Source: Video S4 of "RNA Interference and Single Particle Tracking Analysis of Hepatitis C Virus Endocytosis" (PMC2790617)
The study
The authors use siRNAs to look for host genes needed for hepatitis C virus (HCV) infection of Huh-7.5 human hepatoma cells, and follow single fluorescent virus particles in living cells alongside cellular proteins.

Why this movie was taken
It is one of several live recordings of virus and actin in otherwise untreated cells. The cells transiently express GFP-actin (green, reports actin). HCV particles carry the lipophilic dye DiD in their envelope (Cy5 channel, shown red; overlap with green can look yellow). Virus was bound on ice for 1 h, unbound virus was replaced with fresh medium, and the dish was warmed to 37°C on a spinning disc confocal microscope with a 100× objective. Single panel, a small cropped region of 8.48 × 10.08 µm (53 × 63 pixels, about 0.16 µm per pixel). Alternating 100 ms Cy5 and GFP exposures were taken every 5 s; the printed clock runs from 0 to 650 s. No scale bar is mentioned for this movie.

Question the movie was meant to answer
How does the virus particle behave over time, and what, if any, is its relation to the actin signal around it?

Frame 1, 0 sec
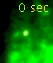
A single hepatitis C virus particle sits in the thin outer region of a Huh-7.5 hepatoma cell, and the film asks whether the cell's actin helps move it. HCV is only about 50–80 nm across, so optical blur sets the apparent size of the DiD spot. In other work, HCV engages CD81, SR-BI, claudin-1 and occludin, enters by clathrin-mediated endocytosis and fuses from acidified endosomes. Actin could contribute at several steps: cortical filaments can carry or confine receptor-bound virus, branched actin can help a clathrin pit bend inward and pinch off, and filaments can propel or tether the new vesicle. Cold binding holds particles at the surface, and warming lets uptake resume.

At 0 s, the particle lies about 3 µm inside the cell margin, in a region where GFP-actin is fairly dim, with a small separate actin patch about 1.5 µm away toward the edge. Actin signal is much stronger toward what is probably the thicker cell body, and in a patch along the margin. The virus spot also carries strong GFP signal, so actin is probably concentrated at or very near it. One frame cannot show whether that actin is functionally engaged, or whether the particle is still outside or already internalized.

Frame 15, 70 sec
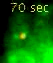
The particle stays associated with actin while making a slow, uneven shift of about 0.7 µm. It barely moves from 10 to 45 s, then travels roughly 0.4 µm in the next 25 s, about 15 nm/s. The neighbouring actin patch and the bright marginal patch shift along the margin in much the same direction, so part of this is probably the cortex, or the whole cell or stage, carrying everything together. The particle's own movement is its approach to the small patch, which narrows the gap to about 1 µm.

GFP-actin at the particle varies relative to DiD without disappearing, as expected if filaments there turn over. At 70 s it lies mainly on the inward side, behind the outward-moving virus. That would fit actin pushing from the rear, but a small channel misalignment could look the same. This pace is slower than typical actin-comet propulsion in other systems, and suits a particle tethered to the cortex. Internalization remains undetermined.

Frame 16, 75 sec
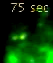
The virus most likely stays where it was, held in a local actin concentration, while the plane being imaged changes. Within 5 s, diffuse GFP-actin drops across the whole thin region, and the strong patches by the margin and cell body stand out more sharply. Filaments would not be expected to disassemble over several micrometres that quickly and evenly, so a focus shift is the likelier cause, though a real movement of the thin cell edge up or down could do the same.

Actin at the particle survives this loss of background, strengthening the case that it is a discrete assembly. It now forms a short body elongated inward, and the neighbouring patch stands out too, still about 1 µm away. The particle's outward drift has paused.

DiD falls relative to actin here, but with focus changing, this cannot be read as envelope fusion or dye loss. Nor does the altered actin shape settle whether filaments push from behind.

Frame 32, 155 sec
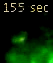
The virus stays held in its actin assembly for about a minute, then the pair shifts slowly along the margin, away from the thin outermost cytoplasm. The particle barely moves until about 115 s, then drifts roughly 0.3 µm by 155 s, under 10 nm/s. The neighbouring actin patch moves with it and remains about 1–1.3 µm away, so both probably sit on the same piece of cortex rather than the virus travelling alone.

From about 140 s, GFP-actin dims everywhere at once, in the thin region, the marginal patch and the cell body, and DiD falls by about half alongside it. Two unrelated labels fading together point to the imaged plane leaving this layer, so the apparent isolation of the virus and its neighbour need not mean that the cell edge has retracted.

DiD is strong again at 90–140 s, so its dip at 75 s was not envelope fusion or dye loss. It sometimes lies slightly outward of the actin, but not consistently, and the virus makes no outward progress. This weakens the rear-pushing idea and favours tethering or confinement. Uptake remains unresolved.

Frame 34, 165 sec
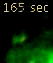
The virus remains held beside its neighbouring actin patch, with no sign of directed transport: it shifts by only about 0.1–0.2 µm over 10 s, within the wobble of a spot this faint.

By 165 s, GFP-actin and DiD at the virus have both weakened to their lowest so far, and DiD makes up no more of the remaining signal than at 155 s, and less than at 140 s. The actin is therefore not being lost selectively from around the virus. The surrounding cytoplasm is dim as well, so continued focus loss, or a tilt of this thin cortex, explains the fading more simply than filament turnover. The spot looks stretched along a slant, as a particle and its actin might when seen out of focus, so its shape is not evidence of a tail.

Actin still bridges the virus and the neighbouring patch, which stays just over 1 µm away, and the strongest actin is not consistently behind the virus. The frames still favour tethering over rear pushing. DiD persists, but this does not show whether the virus is outside or internalized.

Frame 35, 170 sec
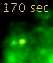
The virus is still held in a compact actin assembly, now back in focus. Within 5 s, GFP-actin reappears across the whole region, from the margin to the cell body, with the bright marginal patch back as well, and DiD triples in strength. Actin could not regrow over several micrometres that fast, so the imaged plane has most likely returned to this layer and the thin cytoplasm was there all along. Recovery is incomplete: the field regains only about three quarters of its 70 s brightness and the thin lobe about half, so some bleaching, real thinning or residual defocus has been added.

Back in focus, the particle is round, with strong DiD and GFP-actin nearly superimposed, so its stretched shape and weak actin at 165 s need not mean filament remodelling. The particle, its actin and the neighbouring patch are all displaced about 0.4 µm with their spacing unchanged, and nearby cell texture shifts by about 0.3 µm, which fits a shared cortex or a stage shift during refocusing, not transport of the virus alone. DiD lies slightly toward the neighbour, too small an offset to show pushing. Persistent actin association is now better supported, but uptake remains unresolved.

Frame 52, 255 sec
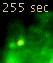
The virus stays anchored in its actin assembly, which now becomes persistently lopsided. From 185 s onward, GFP-actin extends from the particle as a short plume toward the thin lobe of cytoplasm, while DiD often lies slightly on the side facing the margin and neighbouring patch, leaving a faint DiD-rich rim there at 255 s. A fixed channel offset or the alternating exposures could produce that rim, but less easily the plume, so some filaments probably are polarised around the virus.

The particle still travels only about 0.3 µm in 85 s, roughly 4 nm/s. It moves away from the plume, as weak pushing would predict, but the neighbouring patch moves at least as far in a similar direction, and their spacing stays about 1.3 µm. Shared cortical drift with tethering remains the simpler reading.

Meanwhile, the outer edge of the thin lobe holds its place apart from brief dimming, as near 180 s, and an apparent advance near 200 s that does not last. The cell edge is therefore neither steadily protruding nor retracting around the virus, and short-lived changes could be ruffling or focus. DiD remains concentrated, with no sign of envelope dye dispersal, but internalization is still unresolved.

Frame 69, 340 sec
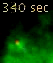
The virus now moves relative to the actin it was embedded in, the clearest sign so far of possible pushing from behind. Between about 260 and 300 s, DiD shifts roughly 0.5 µm toward the margin, about 12 nm/s, while the main actin body and the neighbouring patch barely move. Cortical drift alone cannot explain this. DiD and actin nearly coincided at 170 s, so a fixed channel offset cannot explain their present separation of over 0.5 µm either.

Actin remains attached as a short rear body, as expected if branched filaments were growing against the virus or its vesicle. A motor pulling the virus partly free, or a pull from the neighbouring actin it is approaching, would look similar. The virus then stalls until 340 s, while the rear actin swings toward the cell body and dims. The whole region loses about a quarter of its GFP-actin from about 310 s onward, so focus or bleaching probably explains much of that dimming, and it cannot be read as a tail disassembling. Tail-like actin does not ensure movement here; the virus may still be tethered.

The thin lobe also narrows and dims, through retraction or focus change. DiD stays compact, and uptake remains unresolved.

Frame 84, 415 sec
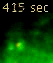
The virus hovers between separation from and overlap with its actin, which argues against sustained propulsion, though part of the switching tracks the plane being imaged. It stays stalled until about 375 s. The GFP-actin behind it brightens by about a third after 350 s, but the whole region brightens by as much, so this need not be new filament growth.

DiD nearly vanishes at 380 s while the actin stays bright, so the actin signal there is not dye bleed-through. Its return rules out fusion or dye loss; the particle probably moved briefly out of the focal plane, or the Cy5 exposure failed. At 385–390 s, as the surroundings dim, DiD lies almost exactly on the actin, about 0.6 µm from where it had been. At 395 s, as they brighten, it is back outside, about 0.6 µm from the actin centre, before moving inward again by 400–405 s. Those jumps could be real hops on a loose link, or different depths of a tilted assembly.

From 365 to 415 s the virus shifts about 0.5 µm along the margin. The neighbouring patch moves about 0.4 µm the same way, keeping their 1.3 µm spacing, while the actin body shifts under 0.2 µm and its gap to DiD narrows from 0.5 to 0.3 µm. Shared cortical drift can therefore account for most of this return, and an elastic recoil is not required. Uptake remains unresolved.

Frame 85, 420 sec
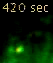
The virus and the actin assembly around it move as one unit, while the focus, or the height of the thin cell edge, changes again. Diffuse GFP-actin drops within 5 s from the thin lobe to the cell body, as at 75 s, too fast and widespread for filament disassembly. The actin at the virus stays bright and compact as this background falls, again supporting a discrete local structure.

DiD shifts about 0.8 µm along the margin, away from the thin lobe, and the actin beside it shifts about 0.7 µm the same way, so their separation stays near 0.3 µm. The neighbouring patch and the nearby cell texture shift only about 0.3 µm. The virus is therefore not sliding along its assembly; both have moved, or been re-imaged at another depth, together. About 0.3 µm is shared with the surroundings, as expected from refocusing or cortex movement, and the rest could be a real local step or the tilt of a structure sampled in a different plane.

Its spacing from the neighbour stays about 1.2 µm, and DiD remains on the neighbour-facing side of the actin. This still suits a tether better than steady pushing; uptake remains unresolved.

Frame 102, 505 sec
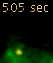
The virus makes a larger excursion out of its actin assembly, slowly, and then snaps back, which points to a flexible link that can be stretched and released. From 420 to 450 s DiD moves about 0.7 µm toward the neighbouring patch, roughly 20 nm/s, while the main actin body barely moves and trails it by nearly 1 µm. By about 435 s a second actin focus lies between them, bridging body and virus. Rear filament growth could drive the advance, but so could a pull from the neighbouring actin.

The virus then stalls until about 475 s. The far actin body fades while the bridging actin, about 0.5 µm from DiD, persists; overall dimming of the region contributes. Between 475 and 480 s DiD returns nearly 0.6 µm in a single 5 s interval, over 100 nm/s, while background GFP-actin hardly changes and the neighbouring patch stays in place, so neither focus change nor cortical drift explains it. Recoil of stretched membrane or filaments, or sudden release from the neighbour, would fit. By 505 s DiD has come back about 0.9 µm and coincides with strong GFP-actin again; the later part is shared with the neighbour's own inward shift of under 0.5 µm.

DiD stays compact for most of this excursion, blurring only briefly, so there is no sign of fusion. The outer thin lobe has faded since 420 s and only partly reappears, through retraction, bleaching or focus. Uptake remains unresolved.

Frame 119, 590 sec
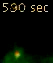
The virus and its actin first shift together, and only later does the virus separate from the actin and snap back. DiD and GFP-actin overlap until 535 s; by 540 s DiD has moved about 0.4 µm away from the thin lobe and toward the margin, and the actin about 0.35 µm with it. The neighbouring patch also shifts in part over the next 10–15 s. This is therefore largely a joint step, not the virus leaving its assembly.

Actin at the virus then rises by about 30% up to 560 s, while the background stays level and the neighbour gains less, so some local assembly is likely. It lies close to DiD, offset by under 0.3 µm, and the virus makes little net progress meanwhile, so the rise is not clearly propulsive. At 565 s the actin drops by a third as the background does the same, probably focus.

By 575 s DiD sits about 0.4 µm to the neighbour side of the actin. By 580 s it has returned about 0.5 µm in one 5 s interval, with little change in background or neighbour, and overlaps the actin again. That abrupt return repeats the recoil at 475–480 s and fits a stretched link letting go, whether the stretch came from pushing or from a pull.

The thin lobe's visible edge recedes by about 1 µm by 590 s, but the whole region fades too, so retraction, focus and bleaching cannot be separated. DiD stays localized, with no sign of fusion; uptake remains unresolved.

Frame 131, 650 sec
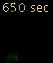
The virus and a compact actin spot move back and forth together to the end, showing coupling more than escape. From 590 to 600 s DiD moves about 0.7 µm away from the cell body, most of it in the last 5 s, and its actin spot moves about 0.6 µm with it while the neighbouring patch shifts only about 0.2 µm. Some actin is left on the inward side, and DiD largely overlaps actin again by 610 s. Between 620 and 630 s DiD falls inward by roughly 0.8 µm, the actin by about 0.6 µm and the neighbour by about 0.4 µm, so much of this step is shared. By about 640 s DiD has moved partly back out and lies beside its actin rather than directly ahead of it. This changing geometry fits a loose tether better than one stable propelling tail.

The thin actin-rich cytoplasm continues to fade and its visible edge to recede. Between 640 and 650 s DiD and GFP-actin are lost together across the region, most simply through focus loss, so this does not show uptake, fusion or actin disassembly. DiD was still compact and strong at 640 s.

Overall, the movie supports persistent actin association, with slow drift shared with nearby actin and reversible movement on top of it, but neither causation by actin nor internalization is established.

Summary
A hepatitis C virus particle stays coupled to a compact GFP-actin assembly in thin Huh-7.5 cytoplasm, probably by a flexible tether to the cortex. Actin is already concentrated there at 0 s and stays discrete through focus changes (75, 420 s), reappearing sharply at 170 s. Virus and assembly creep together along the cell margin, away from the thin outer region. By 420 s the virus has moved nearly 3 µm and the neighbouring actin patch about 2.6 µm, so most of this drift is shared. Some of it comes in jumps at focus changes: about 0.4 µm at 170 s and 0.8 µm at 420 s. By 650 s the virus's net shift is about 4 µm, averaging 6 nm/s.

On top of the drift, the virus moves about 0.5–0.7 µm out of its actin at 260–300 and 420–450 s, at roughly 12–20 nm/s, and about 0.4 µm by 575 s. Two of these end abruptly, with 0.5–0.6 µm returns inside one 5 s interval at 475–480 and 575–580 s. At other times, as at 415–420, 535–540 and 590–600 s, virus and actin step together. DiD shows no lasting dispersal before a general fade at 645–650 s, so no fusion is evident.

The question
The movie answers partly. The virus persistently associates with local actin and moves slowly and reversibly, while drifting along the margin with nearby actin. Frames at 0, 255 and 420 s show the association and shared drift; those at 260–300, 420–450 and 575 s show DiD separating from trailing actin. The stalls and sudden returns argue against a steadily propelling tail, and the pace is far below baculovirus actin comets, which reach 50 µm/min (PMC3891563). Weak intermittent pushing, pulling by neighbouring filaments, or tethering to a moving cortex remain possible. A companion cytochalasin D movie is described by its authors as losing directional virus movement, but it shows another particle in another cell. Without a drug in this movie or an internalization marker, neither cause nor uptake is established. At 650 s both labels disappear, so the loss of DiD cannot be read as an endocytic event. Focus changes limit interpretation at 75, 140–170, 380–395, 420 and 650 s, and GFP-actin loses brightness overall.

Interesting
1. The virus creeps out over tens of seconds but snaps back within 5 s, twice, with little change in background or neighbouring actin. This suggests a stretchable link, perhaps membrane or a receptor bound to cortical filaments, that stores tension. Moderate confidence; the earlier return at 385–415 s is confounded by focus and shared drift. Faster 3D tracking, with latrunculin or myosin II inhibition, would test whether the recoil needs actin or contractility.

2. The virus and neighbouring patch drift together, covering roughly 1.7–1.9 µm by 255 s, while the bright marginal patch moves much less, perhaps 0.5–0.6 µm. This suggests local cortical flow rather than stage drift alone, although the marginal patch sits at the crop edge and refocusing adds shifts. Moderate to low confidence. Actin speckle tracking with fixed fiducial beads would test it, and blebbistatin would test myosin's role.

3. Actin at the virus rises about 30% to a peak at 560 s without net advance of the virus, which separates later, by 575 s, and then returns. Filaments might be resisting or retrieving the virus, or answering membrane tension, rather than driving it. Low confidence, from one rise at 5 s sampling. Faster imaging with Arp2/3 and clathrin markers, plus CK-666 and a pH-sensitive envelope label, could establish the order of events and whether the virus is internalized.

